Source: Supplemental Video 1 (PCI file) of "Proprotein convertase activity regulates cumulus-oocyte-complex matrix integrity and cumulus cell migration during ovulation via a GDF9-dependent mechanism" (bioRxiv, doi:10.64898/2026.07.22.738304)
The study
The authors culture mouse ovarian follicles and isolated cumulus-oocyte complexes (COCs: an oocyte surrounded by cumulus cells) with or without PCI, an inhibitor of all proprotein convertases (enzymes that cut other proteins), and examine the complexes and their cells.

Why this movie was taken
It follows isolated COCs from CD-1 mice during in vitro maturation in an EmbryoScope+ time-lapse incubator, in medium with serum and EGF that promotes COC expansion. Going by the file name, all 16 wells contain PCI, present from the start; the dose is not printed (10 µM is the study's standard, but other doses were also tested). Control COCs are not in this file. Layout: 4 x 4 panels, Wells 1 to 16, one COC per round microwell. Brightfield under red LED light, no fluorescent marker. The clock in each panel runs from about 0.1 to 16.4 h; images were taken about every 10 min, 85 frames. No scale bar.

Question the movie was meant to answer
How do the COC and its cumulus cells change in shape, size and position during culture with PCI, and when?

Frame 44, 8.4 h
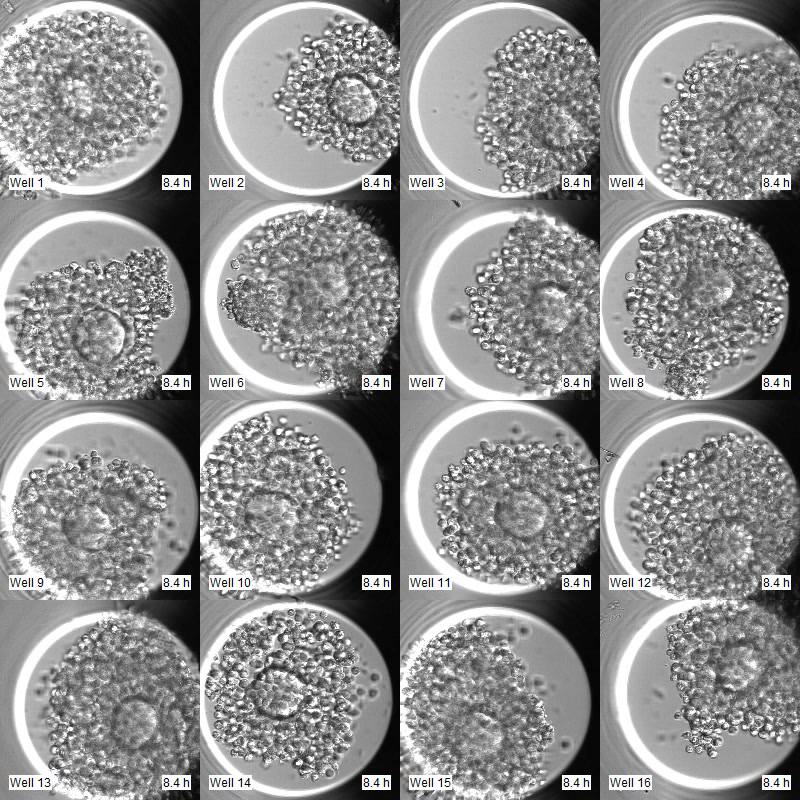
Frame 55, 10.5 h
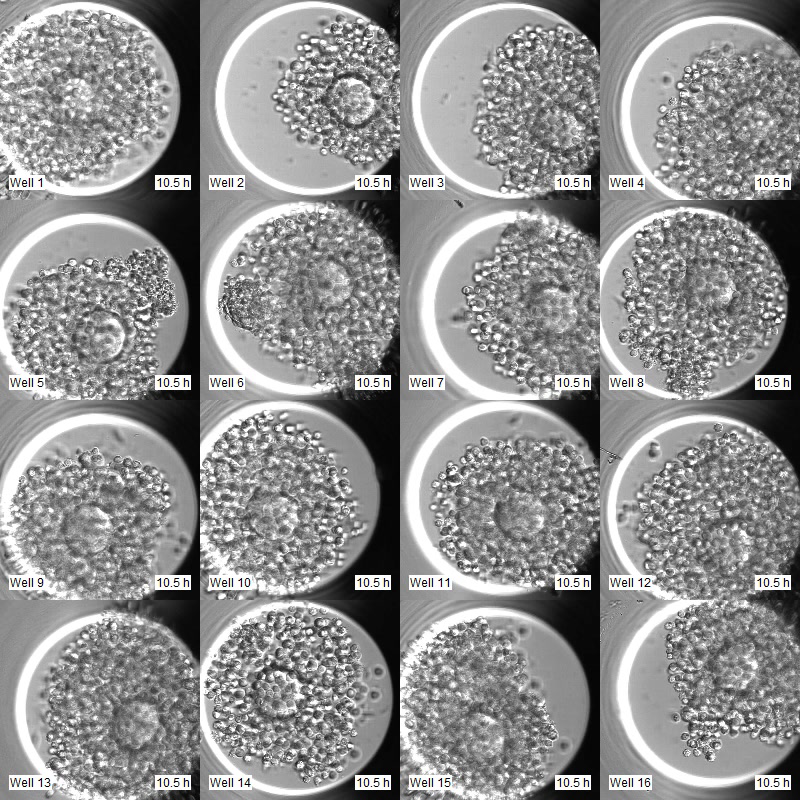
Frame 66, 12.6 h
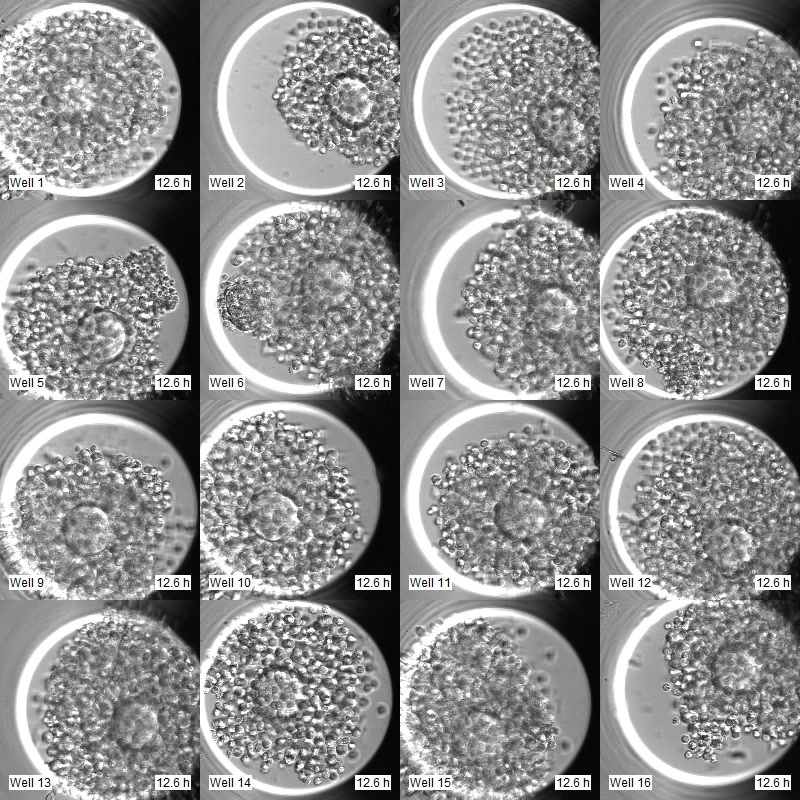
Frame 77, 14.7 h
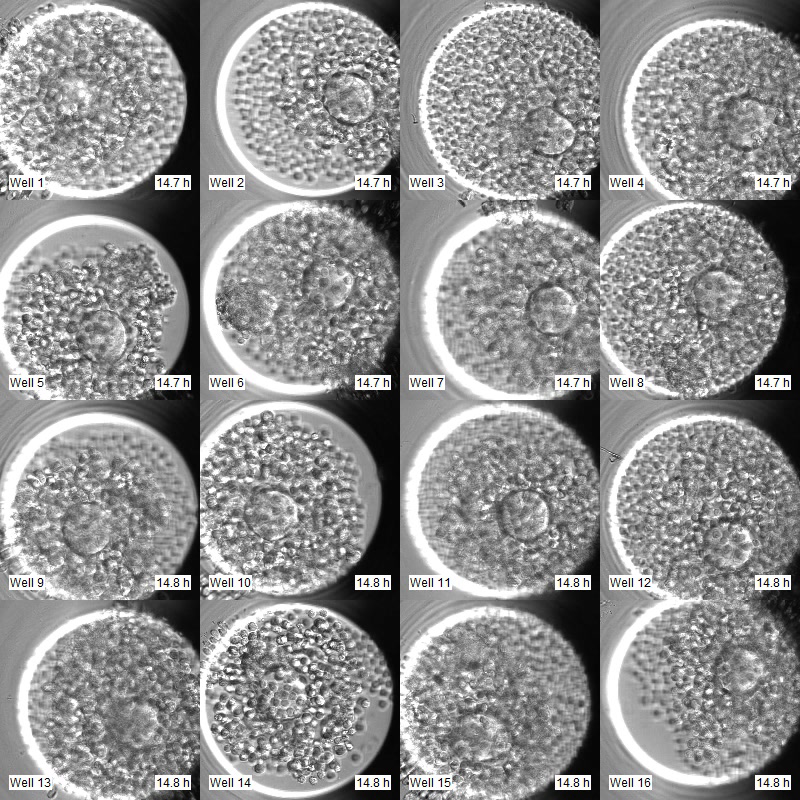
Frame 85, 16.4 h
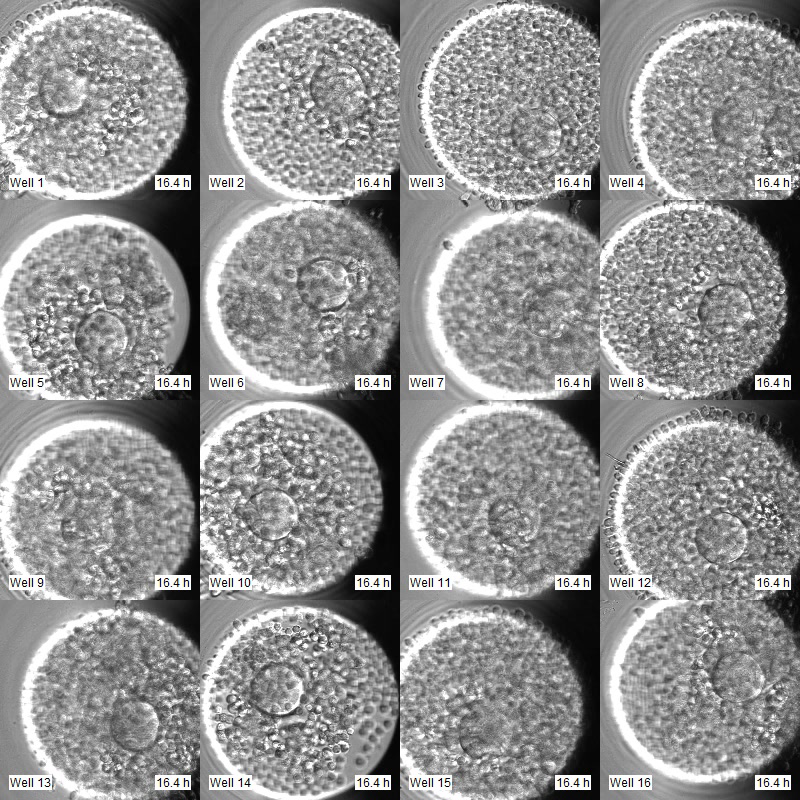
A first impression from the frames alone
The coat fails in layers: out-of-focus cells leave first while the in-focus margin still stands. Seen: in Well 7 at 13.0-13.4 h, blurred cells lie beyond a sharp margin that has hardly moved. By 14.0-14.7 h the sharp margin is lost into a blurred sheet. The fringe in Well 3 also starts blurred. Inference: dispersal begins in one layer, probably at the well floor, and the upper coat then settles into it. This could be gravitational slumping, substrate adhesion that pulls cells out, or a weaker basal matrix. Each predicts a different change in height.

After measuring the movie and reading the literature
Blurred cell sheet spreads as egg coat collapses
In 16 of 16 measurable wells with blocked protein-cutting enzymes, a sheet of out-of-focus cells, probably on the well floor, swept quickly across the empty part of the well at about 12-15 h; whether the bottom of the egg's cell coat fails before the rest is not shown.

What is missing first: only one of 11 focal planes is in the file, so the height of the blurred cells and the order of failure in depth cannot be tested. The timing test that could be run was mixed.

The coat around each PCI-treated egg expands for about 11-12 h and then fails. The first reader saw that in Well 7 blurred cells lay outside a still-sharp edge. This is correct: the edge stands at 13.0-13.4 h while blurred cells enter the gap, and is lost by 14.2-14.7 h. Wells 2, 3 and 4 look alike.

I measured how fast the empty part of each well filled and how sharp the adjacent edge stayed. In this movie the gap was 30% filled before the edge lost 30% of its sharpness in 8 of 9 wells, by 1-6 frames, and tied in one; six leads are clear. The filling texture was mainly blurred. It is not a compression grid, and a refocus would not leave sharp and blurred cells in one frame.

The second PCI movie shows the same fast sheet in 7 of 7 wells, but the order differs: sheet first in two, tied in one, edge first in four. Over both movies the sheet led in 10 of 16.

The fast sweep separates PCI from the comparisons: largest filling in three frames was 0.33-0.70 in 16 PCI wells and 0.03-0.21 in ten control, FII and PCI+GDF9 wells. Most control wells had no gap to score, and two FII wells with small gaps did fill with blurred texture. Slow blurred fringes occur without PCI.

The cells are most likely on the floor: Figure 1F shows a packed layer left in a PCI well. Defocus polarity is mixed, so this remains inferred.

The simplest account is loss of cohesion with slumping and spreading on the floor. Cells released at any height would end there, so a sheet seen first does not prove that the base failed first; I give that 20%. Gravity, crawling and matrix loss are untested as causes.

The paper already reports detachment from 12 h and migration to the well edge, shows the sheet in Sup Fig 1, and argues that freed cells move over the surface. Only the focus-layer description is left as new. It follows, by inference, that the late expansion velocity may partly track the floor sheet, since the red line in Sup Fig 1 crosses it. The authors' 11 recorded planes could decide the order. Dispersal from poorly assembled matrix is known (PMC3507621).

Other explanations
The first two are versions of the best explanation that differ in where failure starts.
1. Loss of cohesion at all heights; cells end on the floor and spread there. For: margin loses focus with or before 30% filling in 5 of 7 wells of the second PCI movie and tied in 1 of 9 here; Well 8 there loosens at its margin before the sheet. Against: clear sheet lead in 6 of 9 wells here. About 60%.
2. Basal layer fails first, or is pulled out by adhesion. For: sheet first in 10 of 16 PCI wells; paper reports a raised adhesion index on fibronectin after PCI. Against: margin first in 4 of 16; no z data or cell tracks; cells from any height would end on the floor. About 20%.
3. Fringe above the focal plane. For: bright skew in the Well 4 fringe, mixed skew in a check. Against: Fig 1F floor layer; packed sheet stopped by the well wall. About 10%.
4. Focus change or compression. Against for the fringe: sharp margin and blurred fringe share a frame; no 8-px grid. Focus drift may still contribute to the later margin blur, which weakens every order measurement. About 5% for the fringe.
5. Static geometry or settled debris: accounts for slow blurred fringes in control and FII wells, not for the rapid sweep. About 5%.

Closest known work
Nearest: the source preprint (PMC13419792, opened through its DOI). Same movies; already reports late detachment, spreading to the well edge, and many cells left in the well. Left as new: only the focus-layer description, that a blurred sheet fills the gap while the margin is often still sharp (10 of 16 PCI wells).
PMC3507621 (opened, passages): COCs without adequate PTX3 matrix organisation release hyaluronan and their cumulus cells disperse after 16 h. Same class of failure, different cause, no layer timing in the passage read.
PMC10652338 (opened, passages): ageing, same time-lapse method with 11 planes; compromised matrix; no layered collapse in the passages read.
PMC9562117 (opened, passages): normal expansion in the same system, fastest in the first 8 h.
PMC4215230 and PMC12306970: seen in search only.

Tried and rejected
Whole-well sharp/blurred area: thresholds too permissive, fringe counted as sharp; replaced by gap and margin measures, which do find the visible cases in Wells 3 and 7.
Defocus polarity as a height test: mixed (three wells agree, Well 4 does not; a check: signs change between frames in Wells 3 and 7).
Compression grid: not found.
General 'sheet first' order: not upheld, 10 of 16 first, 2 tied, 4 reversed.
Specificity is limited: few control wells have a gap, and two small-gap FII wells filled with blurred texture. In PCI+GDF9, margin sharpness fell to 0.58 (Well 10) and 0.50 (Well 15) without a fast sweep, so margin blur is not specific to collapse.
Ring fits were unstable in some panels; differences of 1-2 frames should not be trusted.
Corrected from my first version: the lead is 1-6 frames, not 1-9.

